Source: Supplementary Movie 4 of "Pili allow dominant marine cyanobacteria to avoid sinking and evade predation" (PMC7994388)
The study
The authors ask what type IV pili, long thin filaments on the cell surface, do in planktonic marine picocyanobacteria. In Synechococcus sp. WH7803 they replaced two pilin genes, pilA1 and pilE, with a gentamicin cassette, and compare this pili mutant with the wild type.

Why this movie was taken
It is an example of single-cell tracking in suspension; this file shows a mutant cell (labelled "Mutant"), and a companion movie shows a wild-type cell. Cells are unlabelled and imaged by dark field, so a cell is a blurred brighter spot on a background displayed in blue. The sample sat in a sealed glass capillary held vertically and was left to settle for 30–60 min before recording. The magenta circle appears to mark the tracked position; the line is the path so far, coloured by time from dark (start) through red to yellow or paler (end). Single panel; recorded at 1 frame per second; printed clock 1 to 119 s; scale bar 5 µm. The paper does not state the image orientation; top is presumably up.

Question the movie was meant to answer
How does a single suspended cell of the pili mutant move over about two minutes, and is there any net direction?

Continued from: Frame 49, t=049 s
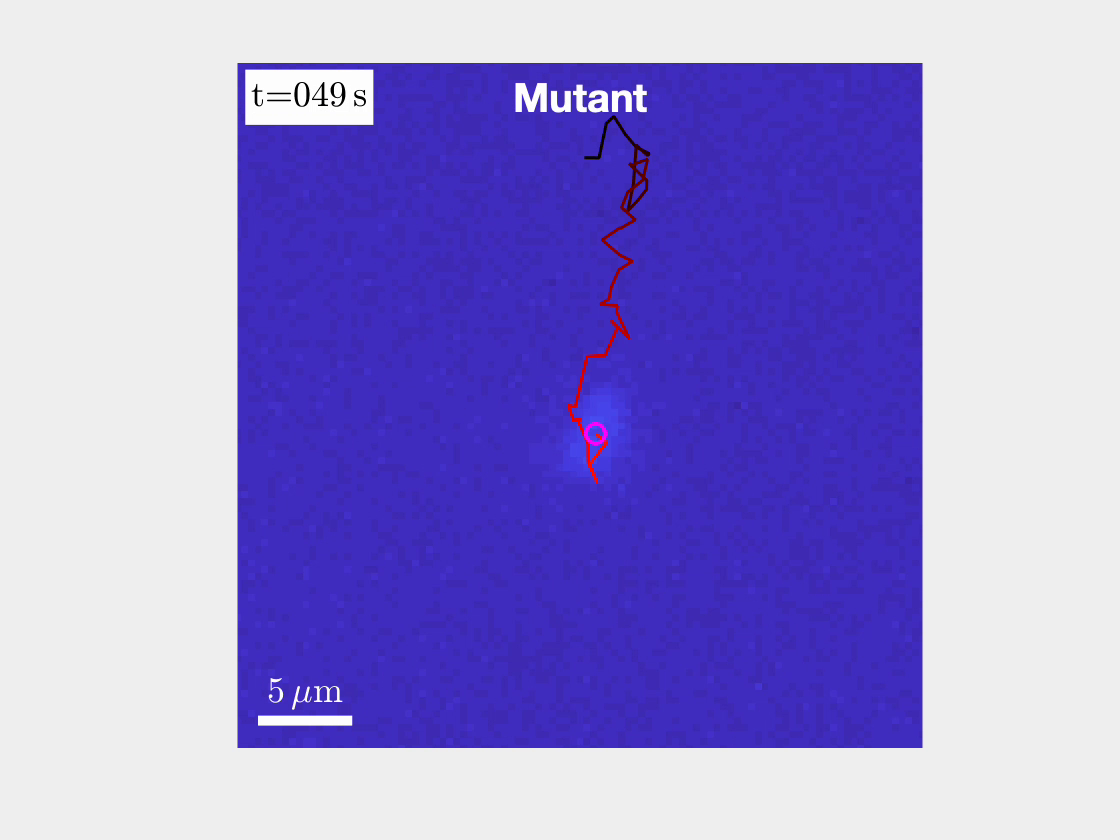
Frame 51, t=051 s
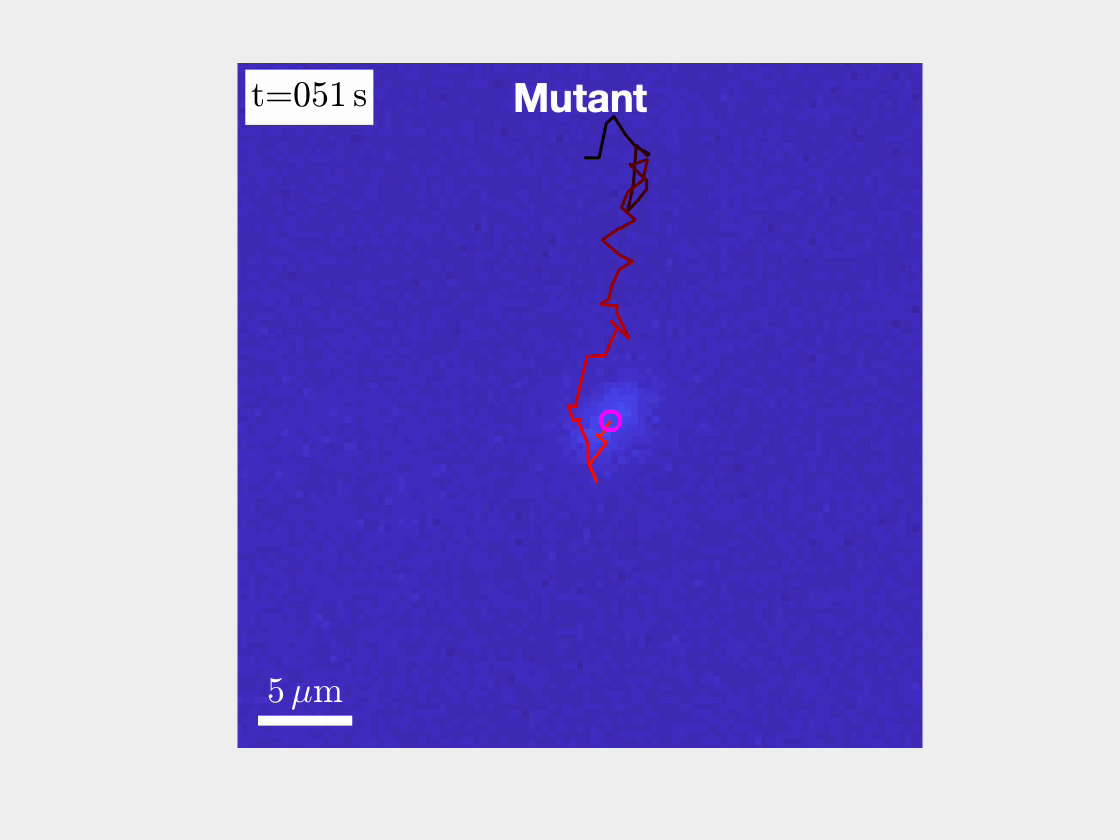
The cell's upward excursion continues, so thermal kicks are still outpacing any downward pull over these few seconds. It barely moves from 49 to 50 s, about 0.3 µm and mostly sideways, then steps roughly 0.8 µm up and 0.5 µm sideways, an ordinary one-second diffusive kick. The climb since 46 s is now about 3.3 µm, about twice the five-second scatter its own steps predict. Starting from the lowest point exaggerates it, so it still calls for no swimming or buoyancy.

After 50 s the net fall has shrunk to about 14 µm, with 1.4 µm of sideways offset, against about 5 µm of scatter expected per axis. Drift therefore remains likely but slightly less pronounced, at about 0.28 µm per second.

The halo resolves into two faint lobes that tilt from nearly upright to clearly oblique by 50 s and stay so at 51 s. Two lobes turning together favour a dividing cell or attached pair reorienting by rotational diffusion, though blur keeps this unproven.

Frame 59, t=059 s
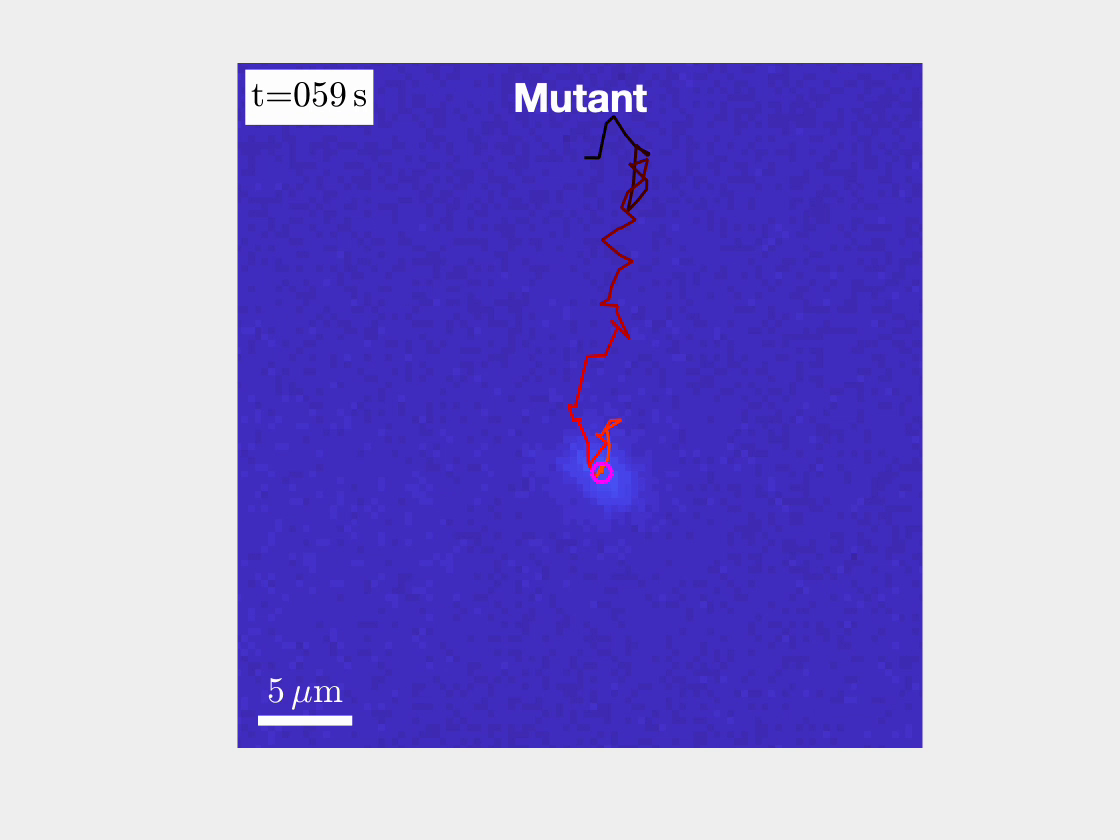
The cell gives back most of its upward excursion, so the random walk has resumed its slow loss of height. After a sideways step of about 0.5 µm, it descends about 3 µm from 52 to 57 s, rebounds by less than 1 µm, then slips down again by 59 s. It is still slightly above its low point at 46 s, so a downward bias of a few tenths of a micrometre per second can be cancelled by thermal kicks for over ten seconds.

After 58 s the net fall is about 16.7 µm, with 0.9 µm of sideways offset, against about 5.4 µm of scatter predicted from its own steps, a threefold excess. The whole path is only about 4 µm wide, so the vertical axis alone stands out, as sinking would make it; flow remains possible.

The elongated halo turns from upright to sideways, then to the opposite tilt, over several seconds. That supports a tumbling dividing cell or pair, which would also diffuse more slowly than a 1 µm sphere, as this cell does.

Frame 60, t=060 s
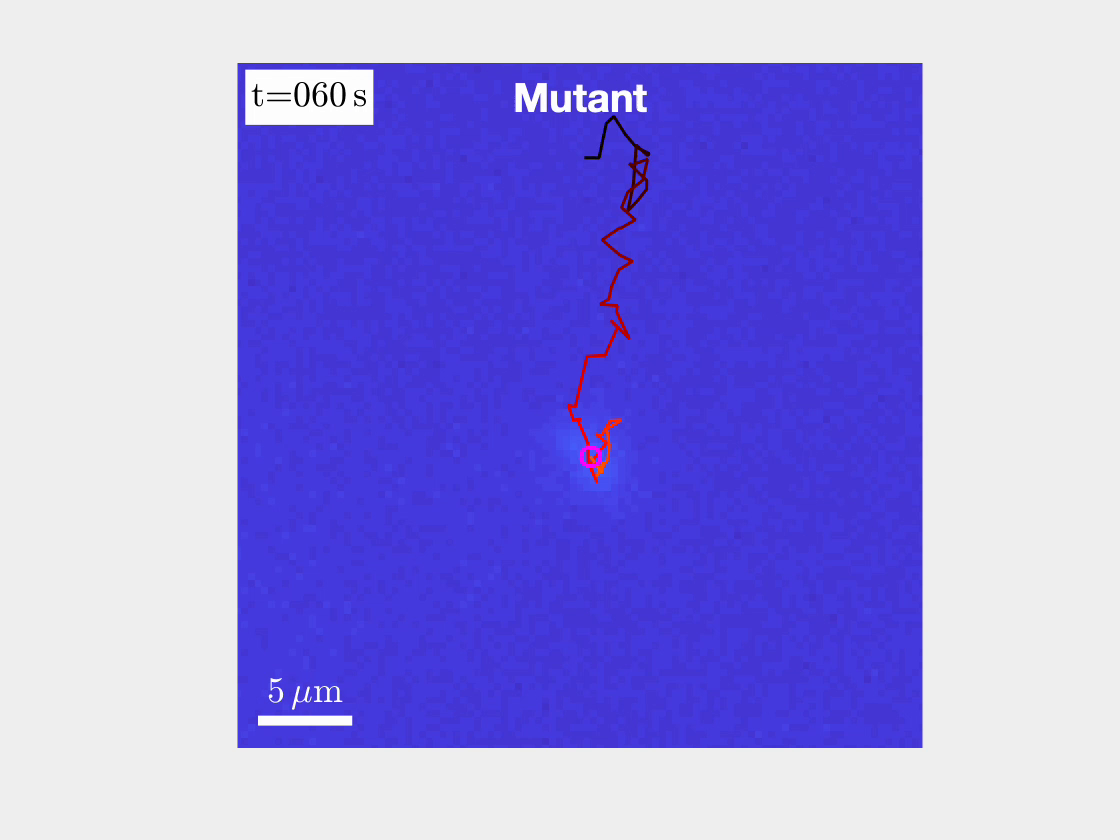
The cell takes an ordinary thermal kick against its descent, moving about 0.9 µm up and 0.6 µm sideways in one second, so it needs no swimming or buoyancy. Both lobes of its scattered light shift together, so the cell really moved and this is not just the tracked centre sliding between lobes.

The cell now sits about 1.4 µm above its low point at 46 s, although a steady drift at the earlier average would have carried it about 4 µm lower. Diffusion over 14 s could scatter it by roughly 3 µm, so this stall is compatible with weak, constant sinking, but also with a flow that has slackened. After 59 s the net fall is about 15.8 µm with almost no sideways offset, averaging 0.27 µm per second, so a downward bias remains likely.

The lobes keep nearly the same tilt, so the presumed dividing cell or pair turned little. They stand out less partly because the whole background brightened.

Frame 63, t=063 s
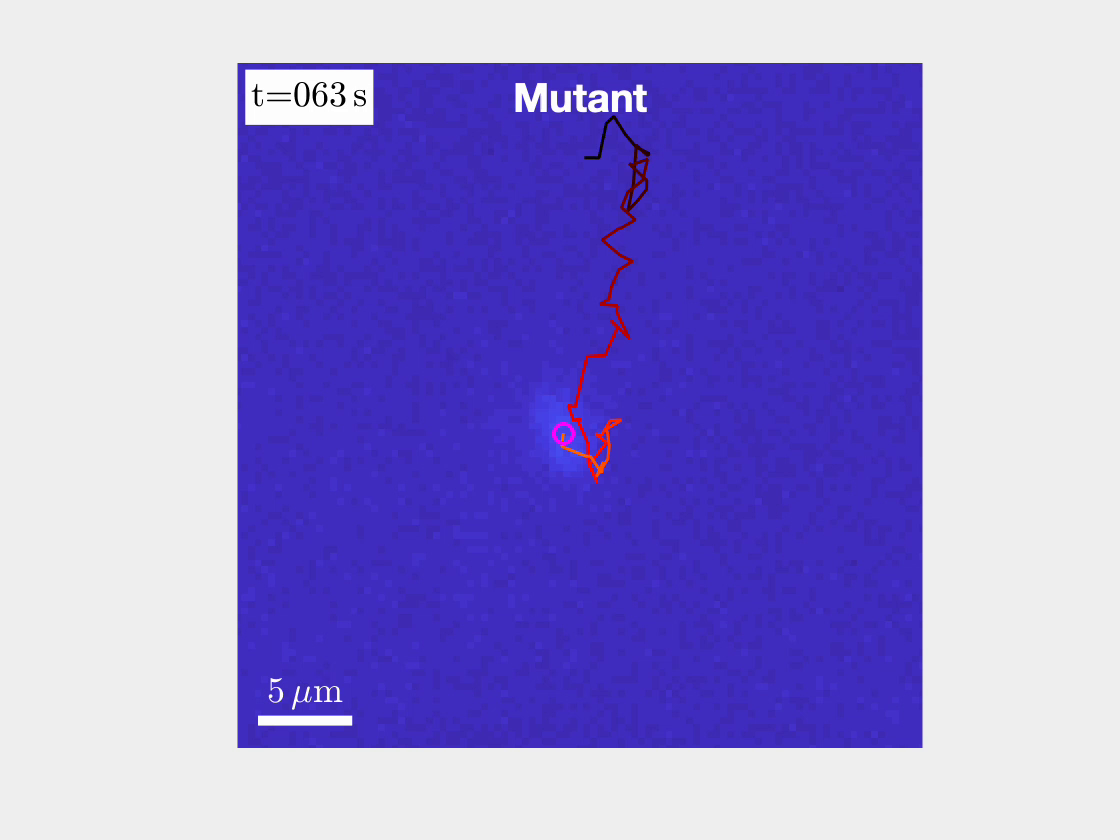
The cell drifts sideways and climbs again, so its descent has stalled for longer and a steady fall at the earlier pace looks less likely. It barely moves for a second, then steps about 1.3 µm sideways and 0.5 µm up, and finally rises another 0.7 µm. Thermal kicks can explain each move without swimming or buoyancy.

The cell is now about 2.6 µm above its low point at 46 s, whereas the earlier average would have carried it about 4.6 µm below. That 7 µm gap is more than twice the 3 µm of scatter its own steps predict over 17 s, though starting from a low point exaggerates it. A run of upward kicks after some lucky downward ones, or a changing flow on top of sinking, would fit. After 62 s the net fall is about 14.6 µm, or 0.24 µm per second, still two and a half times the expected scatter.

The halo shrinks to a compact, brighter spot at 62 s, then lengthens at a steeper tilt, consistent with a dividing cell or pair tumbling through near end-on, though refocusing could contribute.

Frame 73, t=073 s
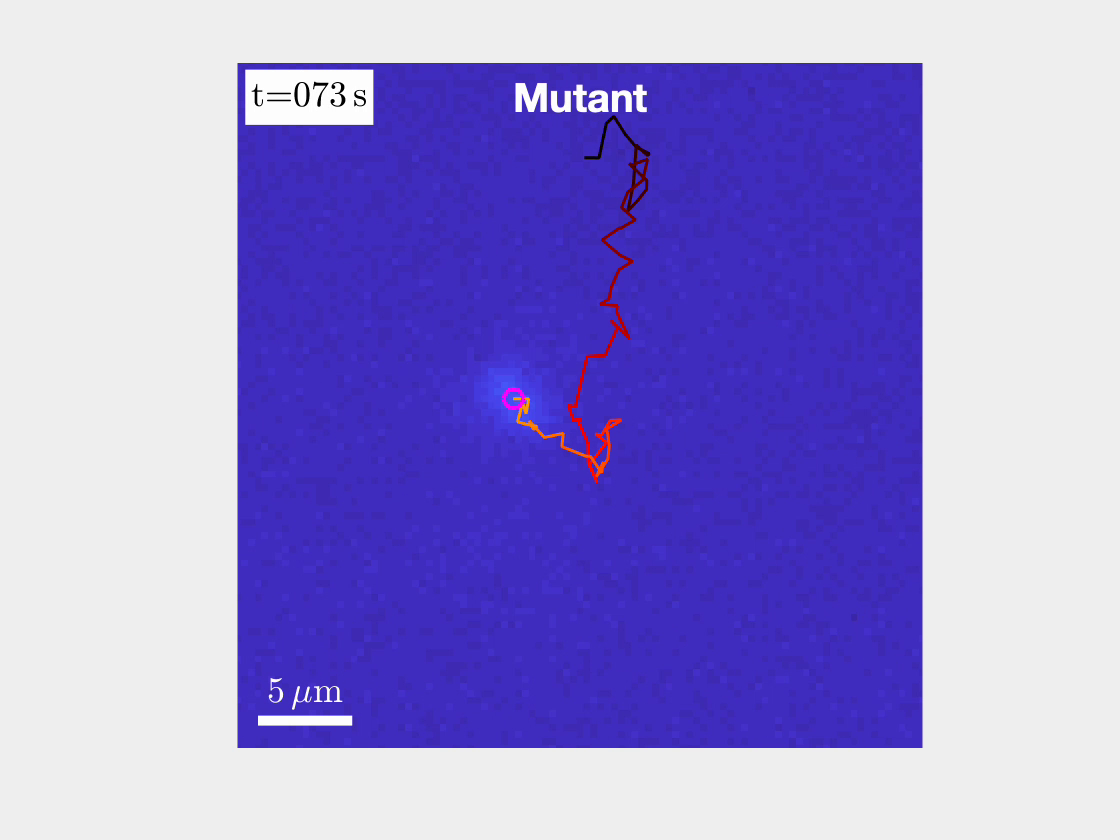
The cell is still gaining height and moving sideways, so any downward pull is being cancelled for longer than the early run suggested. It moves about 1.9 µm sideways and 0.7 µm up by 65 s, nearly halts until 68 s, then rises in back-and-forth steps, ending 1.9 µm higher and 2.6 µm aside. Thermal kicks cover each step without swimming.

It now lies about 4.5 µm above its 46 s low, where steady drift at 0.3 µm per second would have put it 8 µm below. That gap is about three times the scatter its own steps predict. Starting from the lowest point inflates it, but the early fall probably owed something to chance, or a weak upward flow is now opposing sinking. The net fall, 12.8 µm, is still about twice what diffusion alone would give, so sinking is less clear than before but not discarded.

The path has widened to 7 µm, about what this cell's own step sizes predict for 72 s.

The elongated halo swings from steep to sideways, rounds up, then tilts again, consistent with continued tumbling of a dividing cell or pair.

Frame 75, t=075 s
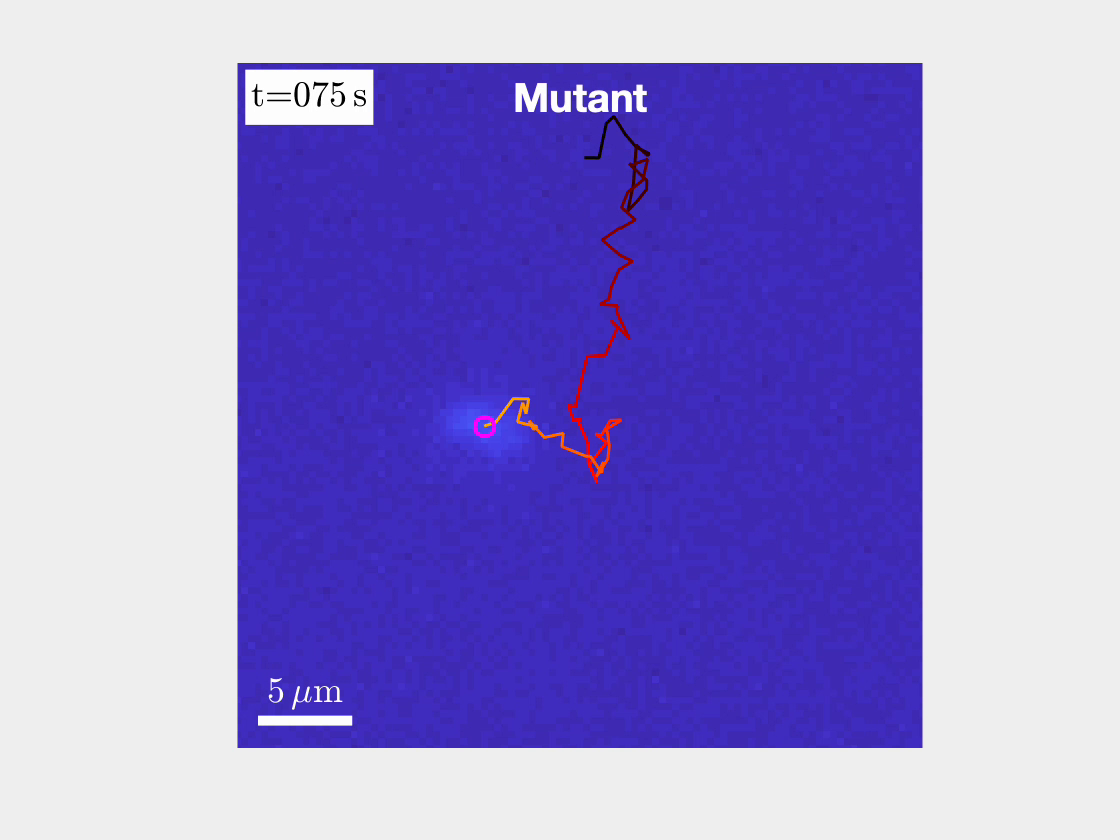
The cell loses height again but also keeps moving sideways, which gravity could hardly cause, so chance or flow can produce a run much like the earlier descent. It drops about 1.2 µm and shifts 0.9 µm sideways in the first second, then moves another 0.6 µm sideways with little further fall. Both are ordinary thermal steps. A tilted elongated body does glide a little sideways as it sinks, but only at a small fraction of its falling speed.

Since 60 s the cell has moved about 5.6 µm sideways, roughly 0.37 µm per second and about twice the scatter its own steps predict. That pace matches the earlier fall, so the speed of a short run alone is poor evidence of sinking; persistence over the whole track counts for more. A slow flow that changed direction is possible.

After 74 s the net fall is about 14.3 µm and the sideways offset 5.3 µm, against about 6 µm of scatter per axis; downward drift remains suggestive.

The halo rounds slightly, then lies more nearly sideways, consistent with the presumed dividing cell or pair still tumbling.

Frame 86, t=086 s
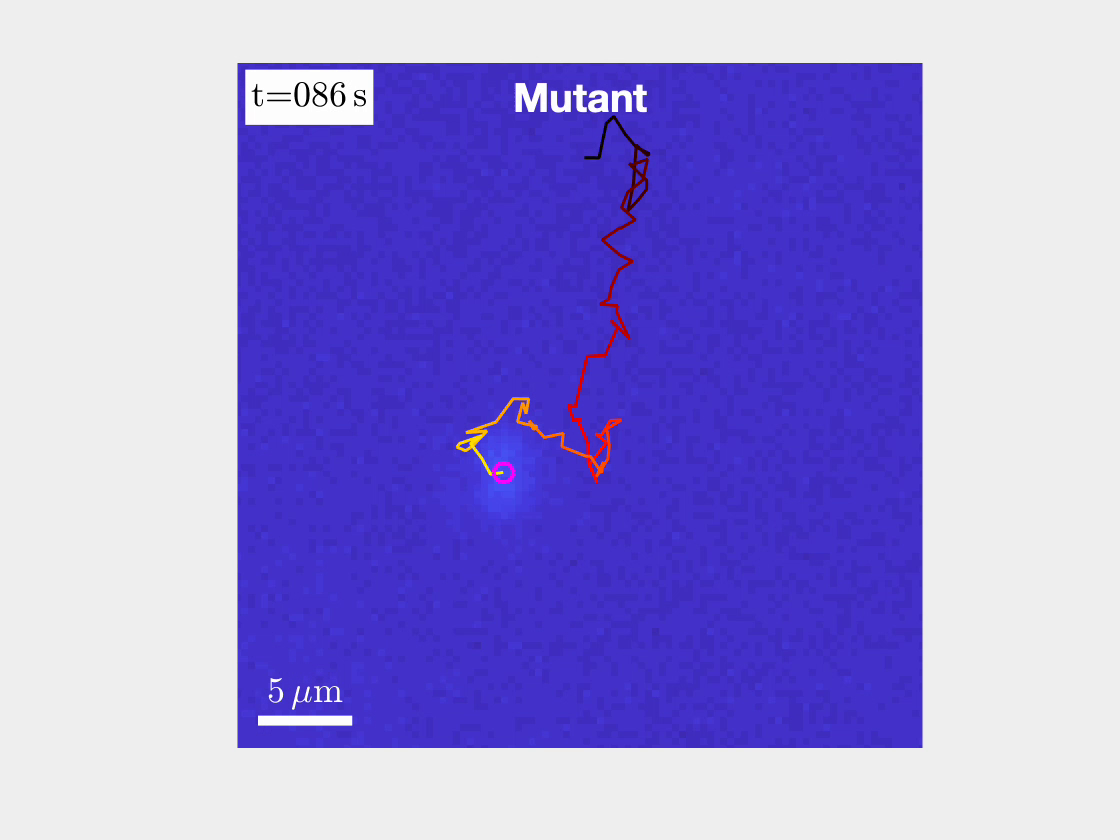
The cell lingers, then slips lower, which again fits thermal kicks dominating sinking over seconds. Until 83 s it shuffles back and forth within about 1.5 µm, including a 1.2 µm sideways jump from 81 to 82 s. It then descends about 1.6 µm by 85 s and moves another 0.7 µm sideways, undoing part of its earlier lateral excursion. That reversal weakens the idea of a steady sideways flow.

The cell is still about 0.5 µm above its 46 s low, so it has lost no net height in 40 s. Drift at the average rate of other mutants would have lowered it about 11 µm, two and a half times the scatter its own steps predict. By calculation, roughly one in ten two-minute random walks with such steady drift would include so long a pause, so it is unusual but allowed; a changing flow is the alternative. After 85 s the net fall is 16.8 µm, also about two and a half times diffusion alone, so a downward bias remains likely.

The halo brightens and compacts at 77 s and most strongly at 80–81 s, lengthening differently between and afterward, ending upright. Repeated cycles favour tumbling of the presumed dividing cell or pair through near end-on, although focus changes may contribute.

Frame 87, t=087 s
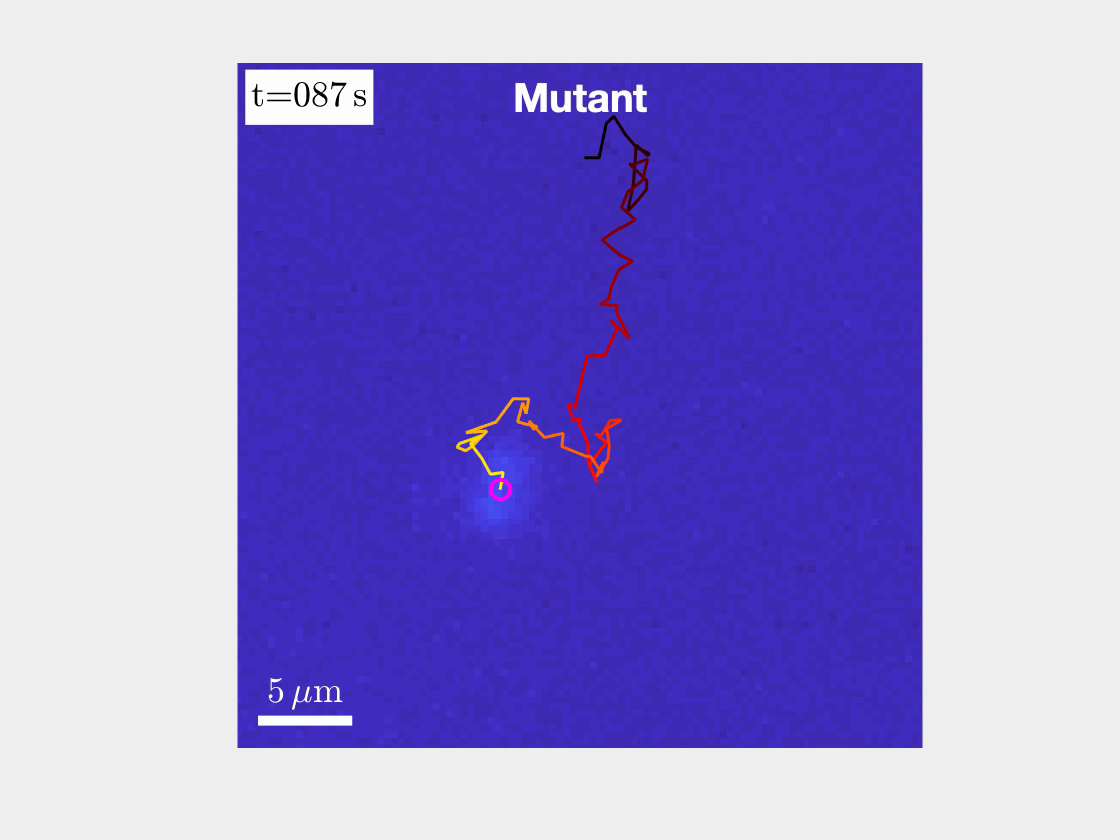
The cell slips below its previous low for the first time in over 40 s, but one step of about 0.9 µm down, with almost no sideways motion, is an ordinary thermal kick. It now lies only about 0.4 µm under its 46 s low. Averaged since then, the descent is about 0.01 µm per second, but an average that starts at a low point is biased, and diffusion alone leaves it uncertain by about 0.1, so it does not show that sinking has stopped.

After 86 s the net fall is about 17.7 µm and the sideways offset 4.5 µm, against about 6.6 µm of expected scatter per axis. The overall average, 0.2 µm per second, remains within reach of the 0.28 seen for other suspended mutants, so a downward bias is likely.

The halo stays nearly upright but separates into a fainter upper and a brighter lower lobe, consistent with a dividing cell or pair seen roughly side-on. Its outer limits shift less than the tracked centre, so uneven brightness of the lobes may exaggerate this step.

